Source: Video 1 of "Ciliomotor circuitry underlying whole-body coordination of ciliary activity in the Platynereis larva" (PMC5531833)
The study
The authors map the neurons that contact the ciliated cells of the larva by whole-body electron microscopy, and use activity imaging, transgenic labelling and neuron ablation to ask how the nervous system controls the cilia.

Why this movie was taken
It is part of the basic description of ciliary activity, before any neurons are examined. A 72 hr-post-fertilization (3-day-old) larva is held mechanically still between slide and coverslip, with no drug treatment stated, and its spontaneous ciliary activity is filmed by differential interference contrast (DIC). There is no fluorescent marker; grey levels are optical contrast only. Single panel. Printed labels mark, from top to bottom, prototroch (the main ciliary band, between head and trunk), metatroch (a band in a small segment behind the head), and paratroch I, II and III (bands of the three trunk segments). The caption gives 60 frames per second for recording and playback, but the file holds many repeated frames (about 410 distinct of 1229), so true frame timing is uncertain. No clock or scale bar is visible.

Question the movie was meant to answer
How does ciliary beating in each labelled band behave over time, and how does activity in one band relate to that in the others?

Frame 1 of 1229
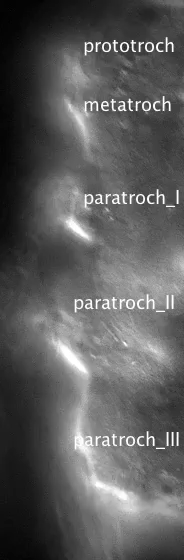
Segmental belts of multiciliated cells ring this three-day-old larva and serve as its swimming motors. The prototroch sits between head and trunk, the metatroch just behind it, and one paratroch on each of the three trunk segments. In each cell, axonemal dynein slides microtubule doublets to bend many cilia together. In ciliary bands generally, neighbouring cilia beat slightly out of phase, as a metachronal wave that drives water backward. In Platynereis and other planktonic larvae, beating can also be interrupted by arrests, linked to depolarisation and calcium entry into the ciliated cells, so beat and pause together set swimming and sinking.

Because the body is held still, ciliary motion can be separated from locomotion. The recording asks whether each band beats steadily or intermittently, and whether separate bands change state independently or together, which would call for a shared signal.

For now the body wall shows bright, oblique faces near the metatroch and the paratrochs, probably the refractile surfaces of the ciliated segments. Soft haze beside the prototroch and paratroch I could be cilia blurred by beating, or simply cilia out of focus. Faint streaks trailing behind paratroch III may be cilia lying backward. One frame cannot distinguish beating from arrest, so the starting state remains open.

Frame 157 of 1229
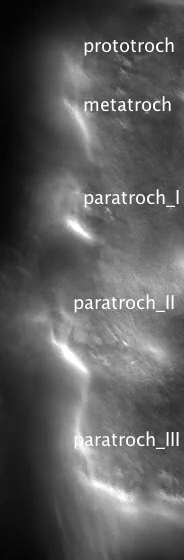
The ciliated cells beat through most of this interval, then stop together for about 12 frames shortly before its end and start again. While they beat, fine projections at paratroch II and cilia at the outer corner of paratroch III change from view to view on a steady trunk, as dynein bends the axonemes to and fro. In the pause, paratroch III cilia join into a smooth arc lying forward along the flank and keep it, the front tips of paratrochs I and II point forward, and the metatroch settles into an even curve. Prototroch motion drops too, less clearly because its cilia are hazy.

A trunk that stays put rules out a body twitch as the cause. Each band stops and restarts within one or two distinct frames of the others, so stop and restart look shared across separate segments. A common neural signal is the likely cause: in this species cilia stay closed while calcium in the ciliated cells rises (PMC7017327). Neither signal nor calcium is visible here. The distinct frames are too sparse to give beat frequency or wave direction.

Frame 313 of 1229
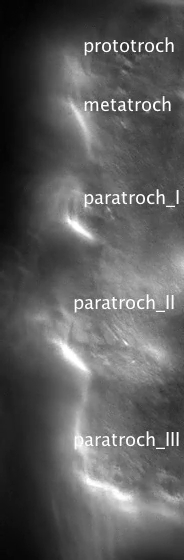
The ciliated cells keep beating between two further shared arrests, one soon after the interval begins and one near its end, each lasting about 12 to 15 frames. In both, paratroch III cilia at the outer corner join into the smooth arc running up the flank and hold it, and the metatroch's front and paratrochs I and II go still within one or two distinct frames. Prototroch motion falls as well. Between the arrests the arc breaks into a stepped edge, the metatroch's front switches between bent and straight, and the projections at paratrochs I and II keep changing, while the trunk keeps its place.

The arc is therefore mainly the posture of closed, resting cilia and not one phase of a stroke. Its return in the same bands at the same time fits a shared stop signal that halts dynein-driven strokes through calcium, though neither is visible.

In the first arrest the part of paratroch III nearer the midline moves on nearly as before, while in the second it stops with the rest. The shared signal may not reach every cell of a band equally.

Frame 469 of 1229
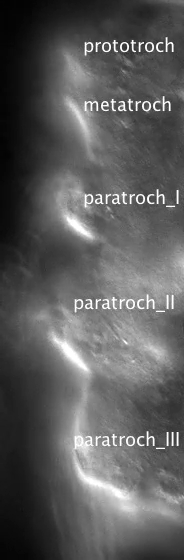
The ciliated cells beat without a pause through almost all of this interval, a run of roughly 170 frames after the last shared arrest. Cilia at the outer corner of paratroch III pass through a stepped edge and partly opened gaps while the trunk beside them barely moves. The metatroch varies between straighter and more curved, and the projections ahead of paratrochs I and II keep changing. The prototroch's haze also keeps flickering, so that band is probably beating too.

During this run the bands repeat at different apparent rates: the prototroch close to one cycle per two distinct frames, paratroch I somewhat slower. Bands seen through the same camera timing would share one apparent rate if one rhythm set every stroke, so each band probably keeps its own stroke rhythm while beating.

In the last few frames paratroch III cilia close into the smooth arc along the flank, the metatroch curves evenly and motion in the prototroch falls. This is the posture of the earlier arrests, so another shared stop may be starting.

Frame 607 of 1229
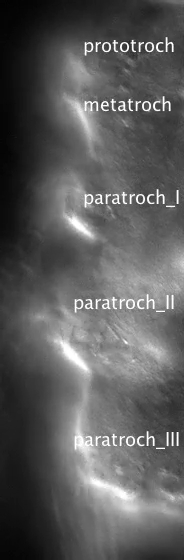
The ciliated cells stop together three times in this interval and beat between. Each arrest lasts about 12 frames, or 0.2 s if 60 frames per second is right. The first carries on from the closed posture just reached. In each, paratroch III cilia hold the smooth arc around the outer corner, the metatroch keeps an even curve, paratroch I stays compact and paratroch II's front stays extended. The prototroch's flicker also weakens, but less clearly.

Between arrests the arc is lost, the corner becomes bare or frayed, paratroch II's front stands apart as a fork and the metatroch's front kinks. The inner part of the bright strip and the trunk tissue beside it hardly shift, so mobile shafts on an anchored ciliated surface are changing, and a muscle contraction moving the segment would not do this.

Stops and restarts coincide across separate segments to within one or two distinct frames. A common signal, probably neural, would explain that; direct spread between well-separated bands is less likely. Repeated short arrests with longer beating between would let such a larva trade swimming against sinking.

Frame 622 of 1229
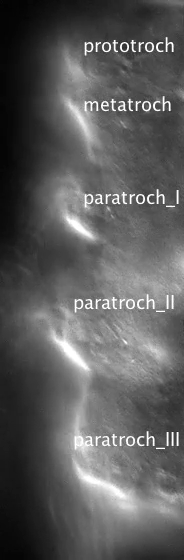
The ciliated cells beat for most of this interval, then several bands close almost together in the last few frames, probably the start of another shared arrest. At paratroch III, cilia at the outer corner open a gap, partly fill it and fray, then draw into a crisp arc running up the flank, while the neighbouring trunk tissue barely moves. In the last view the bright edge of paratroch II also reaches further forward, and the metatroch has lost its kinked front for an even curve. Paratroch I changes little in outline, and the prototroch is still flickering.

This set of postures is the one the bands held in the previous arrests, so it carries more weight than a chance match of stroke phases. One view cannot show a hold, however. If a shared signal has depolarised the ciliated cells and calcium is rising in them, the postures should now persist together. If beating continues, they should break up band by band.

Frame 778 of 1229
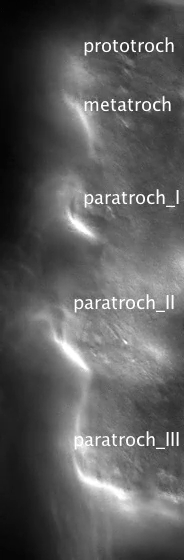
The ciliated cells spend much of this interval stopped, in four shared arrests separated by bouts of beating. The first, just begun, lasts about 15 frames. All the bands then restart for only two or three distinct frames, with paratroch I moving strongly, and stop again for about 38 frames (about 0.6 s at the nominal rate), the longest arrest so far. Two shorter arrests follow, the last still held at the end. In each, paratroch III keeps the smooth arc up the flank, the metatroch keeps an even curve, and paratrochs I and II hold their fronts forward; between arrests all of them fray and blur. During the long arrest the prototroch's flicker falls to about half, so it stops too. The trunk tissue stays put.

Such a clean hold in every band, ended and resumed almost at once, is strong evidence that one signal switches separate segments on and off. The short burst inside the first pause suggests that the signal itself comes in pulses. A neural pacemaker is a likely source: rhythmic catecholaminergic cells are proposed to drive closures in this larva (PMC7017327). No neuron or calcium signal is visible here.

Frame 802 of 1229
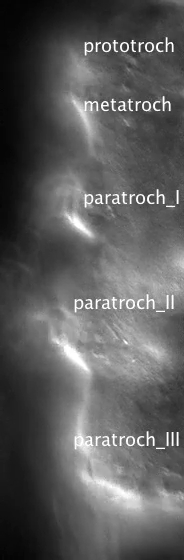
The bands come out of a brief shared arrest almost together and resume beating. Paratroch III cilia keep the smooth flank arc at first, then within a few frames it breaks into a frayed edge and a bare corner; a dark-gapped remnant rebuilds only at the end. Over the same few frames, the forward extension of paratroch II shortens and frays, paratroch I loses its raised tip, and the metatroch's front blurs and straightens. Prototroch motion stays weak for somewhat longer, though haze makes its restart hard to time.

The trunk is still when the cilia let go, which argues against a body contraction as the cause of release. Only in the last few frames does the hind trunk begin to shift inward, carrying paratroch III with it, probably a small muscle contraction.

In this species cilia resume beating once calcium in the ciliated cells starts to fall (PMC7017327). A common neural signal that ended the calcium rise in separate segments would make them restart together, as seen here, although neither is visible.

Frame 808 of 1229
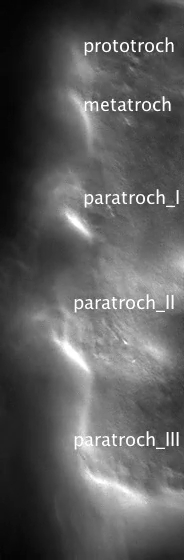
Cilia in four bands come into smooth alignment almost together, probably the start of a new shared arrest. At paratroch III, the frayed cilia first gather into uneven clumps, then within a few frames draw into one crisp line that sweeps around the outer corner. Over the same frames the metatroch's blurred, straighter front becomes an even curve, paratroch I sharpens into a compact bundle, and the front of paratroch II forms a cleaner, longer edge. The prototroch is hard to read in so few frames.

The hind trunk moves as well: paratroch III and the trunk edge in front of it shift inward and slightly forward, while the trunk near paratroch I and the head stay put. This is probably a local muscle contraction or bend. It cannot account for the alignment of the metatroch and paratroch I, where the body is still.

This convergence is what a common depolarising signal would produce if rising calcium stopped dynein-driven strokes in separate segments. The trunk movement had begun before the alignment, so one input may reach both muscle and cilia, or the timing may be coincidence. The test of arrest is whether these postures now hold.

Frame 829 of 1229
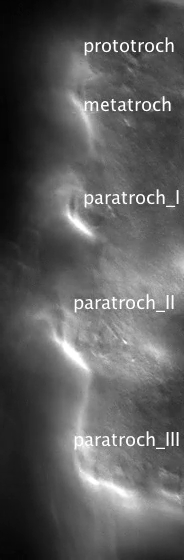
The bands hold their aligned postures for most of this interval, a shared arrest of about 20 frames, and begin to loosen at its end. Paratroch I remains a compact bundle, paratroch II keeps its clean front edge, and the metatroch keeps a narrow curve. Prototroch motion falls to about half, and fine projections emerge from its haze late on, so that band has probably stopped too.

Paratroch III keeps a continuous line while the segment is carried along. The hind trunk moves inward a little further early in the hold, then relaxes outward and slightly backward, almost to its former place by the end. The head and the trunk near paratroch I stay still, so this is probably a local muscle contraction letting go.

Rising calcium could be holding the dynein-driven strokes, and a common neural signal would explain separate segments stopping together; neither is visible here. Earlier arrests came without any such trunk movement, so muscle contraction is not needed to stop the cilia. Paratroch I's newly raised tip and a notch in the paratroch III line are probably the first sign of restart.

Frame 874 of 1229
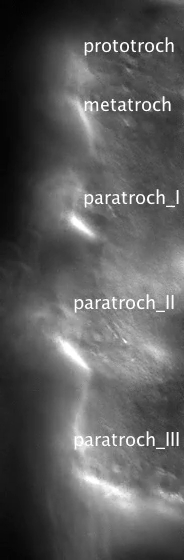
The ciliated cells come out of the shared arrest and resume beating almost together. Early in the interval, paratroch III cilia lose the continuous line around the outer corner, leaving a shorter, fuzzy-edged strip whose texture keeps varying. Over the same few frames the metatroch's front blurs, paratroch I loses its raised tip, and paratroch II's front first splits into fine projections and then shortens. The projections beside the prototroch also sink back into haze, so that band may have restarted too, although its motion stays weaker than usual for a while. The paratrochs then keep changing from view to view, most strongly paratroch I, and do not return to their closed postures, so beating is sustained to the end.

Hold and release close together in separate segments fit a common neural signal ending: in this species beating resumes when calcium in the ciliated cells starts to fall (PMC7017327). Neither signal nor calcium is visible here. The hind trunk finishes relaxing in the first few frames, which could add slightly to the change at paratroch III but not to the bands nearer the head.

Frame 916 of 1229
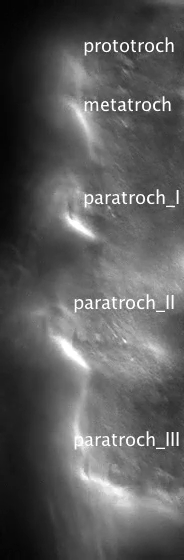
The ciliated cells make another short shared arrest early in this interval, about 13 frames, and then beat to its end. Paratroch III cilia re-form the smooth arc around the outer corner and hold it. Over the same frames paratroch II's front is extended, paratroch I's tip is raised and the metatroch keeps an even curve, and all these bands are nearly motionless. The prototroch's flicker dips only briefly. Then the arc, the extended front and the raised tip are lost almost together, while the trunk tissue barely moves.

After the release, paratroch III alternates between a bare, clumpy edge and one split by a dark gap, paratrochs I and II shorten and re-extend on their own timing, and the metatroch's front varies. The bands therefore share the stop and the restart but keep no fixed pairing of stroke postures while beating.

That is what a common signal would do if it switched dynein cycling on and off through calcium without setting the phase of each stroke. The persistence of the posture across several bands marks the arrest; the arc at paratroch III is one part of it. Neither neurons nor calcium are visible.

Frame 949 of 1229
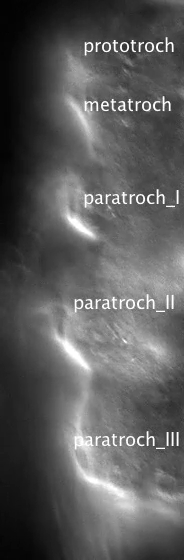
The ciliated cells beat through most of this interval, then several bands close together at its end, probably the start of another shared arrest. At paratroch III, cilia at the outer corner alternate between a dark-gapped fork, a bare edge and a clumped edge. Between the last two views they draw into one crisp line sweeping up the flank. In the same step paratroch II narrows and extends forward, paratroch I tightens into a smooth bundle and the metatroch forms a slender, even curve. The prototroch remains too hazy to judge over so few frames. The trunk edge sits slightly further out during the beating and returns as the bands close, a shift too small to produce these changes in outline.

This is the combination the bands took in each earlier arrest. A common signal depolarising the ciliated cells, with rising calcium halting dynein-driven strokes, would explain it, but neither is visible. One view cannot exclude coinciding stroke phases; an arrest predicts that these postures now persist together.

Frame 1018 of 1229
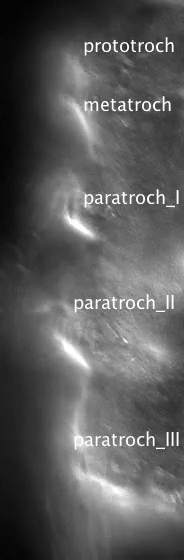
The shared arrest just begun holds for about ten frames, breaks for two or three distinct frames, and is followed by a second of about 15 frames before the cilia beat steadily to the end. In both holds paratroch III keeps the smooth arc, the metatroch an even curve, and paratrochs I and II their extended fronts, all nearly still. In the break the arc is notched, the metatroch's front blurs and the other bands move again. The prototroch quietens in both holds, more in the second. The trunk tissue barely moves.

After the second hold the arc opens beside a dark gap and is lost to a frayed, then clumpy corner, while the metatroch kinks and paratroch II's front shortens and re-extends.

The part of paratroch III nearer the midline stays still right through the break and a little beyond the second hold. The two holds may thus be one long stop signal that most ciliated cells escaped for a few strokes, or two pulses close together. Either way, separate segments again stop and restart nearly together, which fits a common neural signal acting through calcium, although neither is visible here.

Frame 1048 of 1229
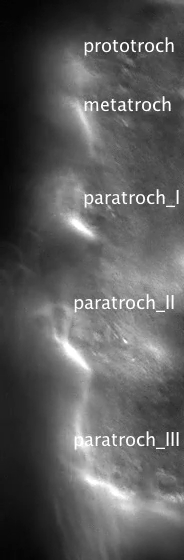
The ciliated cells make one shared arrest of about 12 frames in the middle of this interval and beat on either side of it. Paratroch III cilia first lose their fork, gather into a short curve, then draw into a smooth arc up the flank that keeps nearly the same form across several distinct frames before opening beside a dark gap and collapsing to a fuzzy corner. Over the same frames paratroch II's front stays extended and still, paratroch I stays compact and the metatroch keeps an even curve. All of them move again within one or two distinct frames of each other; paratroch II's front then separates into fine projections and the metatroch straightens. The prototroch quietens only slightly, and the part of paratroch III nearer the midline barely pauses, so this arrest is less complete than the longer ones. The trunk tissue stays nearly put.

A brief common signal, with rising calcium halting dynein-driven strokes, would produce this. A weak or short pulse might stop some ciliated cells and not others, though haze could also hide part of the pause in the prototroch.

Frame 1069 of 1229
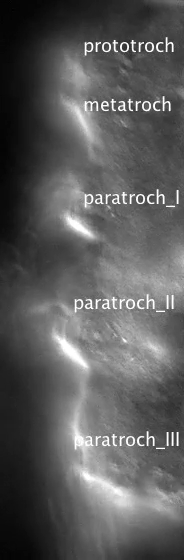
The ciliated cells are most likely beating through this interval, with no arrest in any band. Paratroch III cilia at the outer corner start bare, part into a fork with a dark gap, close into a fuzzy edge, then raise a small tip. They go bare again, reopen the same fork and end as a short, fairly straight strip. The bare and forked postures thus recur in the same order while nearby trunk tissue stays put, which is better evidence for a repeating stroke than a single return to one shape. Repeated frames still prevent converting this to a beat frequency.

The metatroch changes from a straighter line to a curve, blurs and curves again, while paratrochs I and II vary only slightly at their front tips. The prototroch remains hazy.

Dynein is probably cycling without a calcium-dependent stop. The full smooth arc at paratroch III does not return, so whatever produced the last brief alignment has not been repeated, and this stretch adds no test of coupling between bands.

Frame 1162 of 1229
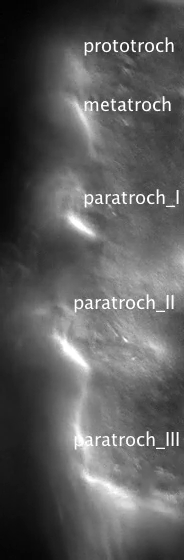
The ciliated cells most likely keep beating, with no arrest held in any band. At paratroch III, cilia at the outer corner lift a small tip, splay into a fork beside a dark gap, close into a compact edge, spread outward again and end as a short hook. The inner strip and the trunk tissue beside it barely move, so this fits mobile shafts on an anchored ciliated surface better than a muscle twitch. The full arc along the flank does not return.

The metatroch is curved both when paratroch III is forked and when it is compact, and later blurs and then slims. Paratroch II's front frays and broadens, while paratroch I changes only at its tip. The prototroch stays hazy.

This lack of fixed pairing suggests that dynein cycles without a common stroke phase across segments. That does not argue against a shared stop signal, which would probably act through calcium to switch beating on or off; this stretch simply contains no clear stop or restart to test it.

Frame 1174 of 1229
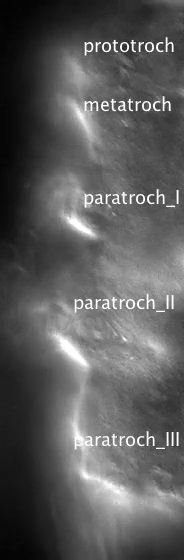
The ciliated cells most likely continue beating, with no band stopping. Paratroch III cilia at the outer corner start as a short hook, flatten into a bare, frayed edge, splay outward into a fork beside a dark gap, then close into an upturned tip. The bare edge, fork and closed tip follow the order seen two notes ago, while the trunk tissue beside them stays put. That strengthens the case for dynein driving a repeating stroke, in which the fork is probably a brief stage when some shafts swing clear of the flank.

The metatroch is curved at first and straightens as the fork appears, staying fairly straight after it closes. Since the metatroch was curved during the previous fork, the two bands still show no fixed stroke phase. Paratroch II's front frays and then broadens, paratroch I changes only slightly at its tip, and the prototroch stays hazy. Without a common stop or restart, this stretch adds nothing on shared calcium or neural control.

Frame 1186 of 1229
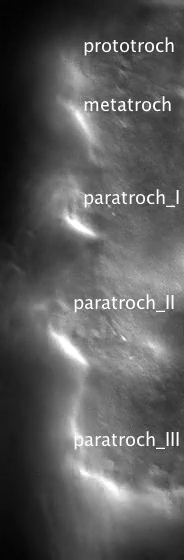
The ciliated cells most likely keep beating, with no band stopping. At paratroch III, cilia at the outer corner lose their small upturned tip, flatten into a bare edge, splay into a fork beside a dark gap, then close into a compact strip. This is the bare-fork-closed order again, with the neighbouring trunk tissue nearly still, so dynein-driven strokes remain the simplest explanation.

Farther inward along the rear edge, a dark pocket appears, fades, returns with the fork and fades again. If it lies between cilia, as seems likely, its first appearance without a fork suggests that parts of one band differ in stroke phase, as in metachronal beating, though no wave direction can be read.

The metatroch lengthens, blurs, then is curved during the fork, whereas it straightened during the last one. Paratroch II's front frays with the fork and then extends, paratroch I changes little, and the prototroch stays hazy. Phases therefore remain unpaired across segments, and shared stop control is not tested here.

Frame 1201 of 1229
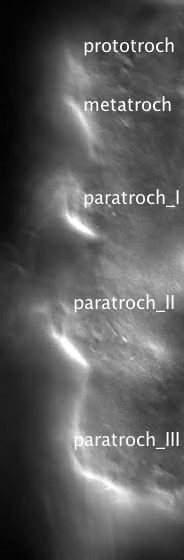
Several bands come into alignment at the end of this interval, probably the start of another shared arrest after a run of about 155 frames of unbroken beating. Paratroch III cilia first vary between a frayed edge and a compact strip, then extend around the outer corner and, in the last step, join into the full smooth arc up the flank, which had been absent throughout that run. Over the last few views the metatroch slims to an even curve, paratroch I raises its tip, and paratroch II narrows and reaches forward. The trunk edge moves outward to inward only slightly.

A pointed streak also emerges from the haze beside the prototroch, as fine projections did in an earlier arrest. It may be slowed cilia, though focus could contribute.

These are the postures that the bands took together in each earlier arrest. A common signal that depolarises the ciliated cells, with rising calcium stopping dynein-driven strokes, would explain the convergence, but neither is visible. Coinciding stroke phases remain possible for a single view; an arrest predicts that the postures now persist together.

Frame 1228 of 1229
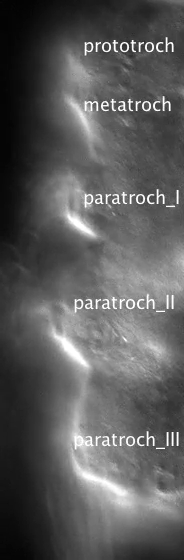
The shared arrest holds for about ten frames, the ciliated cells restart, and another alignment begins as the movie ends. Paratroch III cilia keep the smooth arc over several distinct frames, part from it beside a dark gap, leave a bare corner, then re-form the arc at the very end, while the trunk tissue beside them stays put. Paratroch II's front stays extended during the hold, shortens and broadens as the arc is lost and extends again as it returns, and paratroch I changes similarly but less. The metatroch and prototroch also quieten in the hold, less fully than in the longer arrests, and the prototroch's pointed streak sinks into haze early.

The part of paratroch III nearer the midline stays still a little longer than the outer corner. The final alignment cannot be tested for persistence, but it involves the same bands and postures.

The cells thus end as they have behaved throughout: dynein-driven strokes without a common phase, interrupted by short stops that separate bands enter and leave almost together. A common signal, probably neural and acting through calcium, is the simplest cause, though neither is visible here.

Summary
Multiciliated cells in segmental bands power this larva's swimming: axonemal dynein bends their cilia, and in this species rising calcium is known to hold them closed (PMC7017327). Here beating is repeatedly interrupted by short arrests shared by the bands. Sixteen complete arrests occur, near frames 133–145, 175–187, 283–297, 469–481, 509–523, 566–579, 622–636, 643–682, 714–730, 763–780, 808–829, 880–894, 946–958, 964–980, 1030–1042 and 1200–1211, and another alignment begins at 1225 as the movie ends. Most last 10–20 frames (about 0.2–0.3 s at the nominal 60 frames per second); the longest lasts about 38 (0.6 s). Paratrochs II and III are stopped for nearly a fifth of the movie. Arrests cluster between 469 and 980, with long unbroken beating before 133, from 298 to 468 and from 1043 to 1199. During arrest the cilia lie forward in smooth, steady postures, clearest as the arc at the outer corner of paratroch III. Repeated frames make the absolute times uncertain.

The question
The movie answers it. Activity is intermittent in every band, and the bands stop and restart together, within one or two distinct frames (3–6 file frames). Motion in paratroch III correlates with that in paratrochs I and II at 0.72 and 0.85 and with the metatroch's front at 0.68, but not with trunk tissue (0.09). The prototroch follows (0.61), with shallower drops because its cilia are hazy. While beating, the bands share no fixed stroke phase and repeat at different apparent rates, so the shared element is an on-off state. A common neural signal is the likely cause across separated segments; neither neurons nor calcium are visible here. Beat frequency and wave direction cannot be measured, because strokes are sampled only about two or three times per apparent cycle and may be aliased.

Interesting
1. The metatroch's front stops with the other bands, although the Loop neurons, cholinergic cells reaching the other bands, are reported not to contact it (PMC5498132). Another input may stop it, or overlapping prototroch cilia may contribute to the signal. Confidence is moderate. Calcium imaging of metatroch cells, with Loop neurons ablated, would separate these.

2. Part of a band can escape or outlast a shared arrest. The part of paratroch III nearer the midline barely pauses at 175–187 and 1030–1042, yet stays still through the brief restart of the other bands near 958–964. Cells of one band may differ in input or in calcium handling. Confidence is moderate, from few events. Imaging calcium cell by cell along the band would test it.

3. The hind trunk shifts inward from about frame 799, before the arrest at 808, and relaxes by about 832. Muscle and cilia may sometimes share an input, but the other arrests come without such a shift, so contraction is not required. Confidence in a shared input is low, from one event. Simultaneous calcium imaging of muscle and ciliated cells would test it.

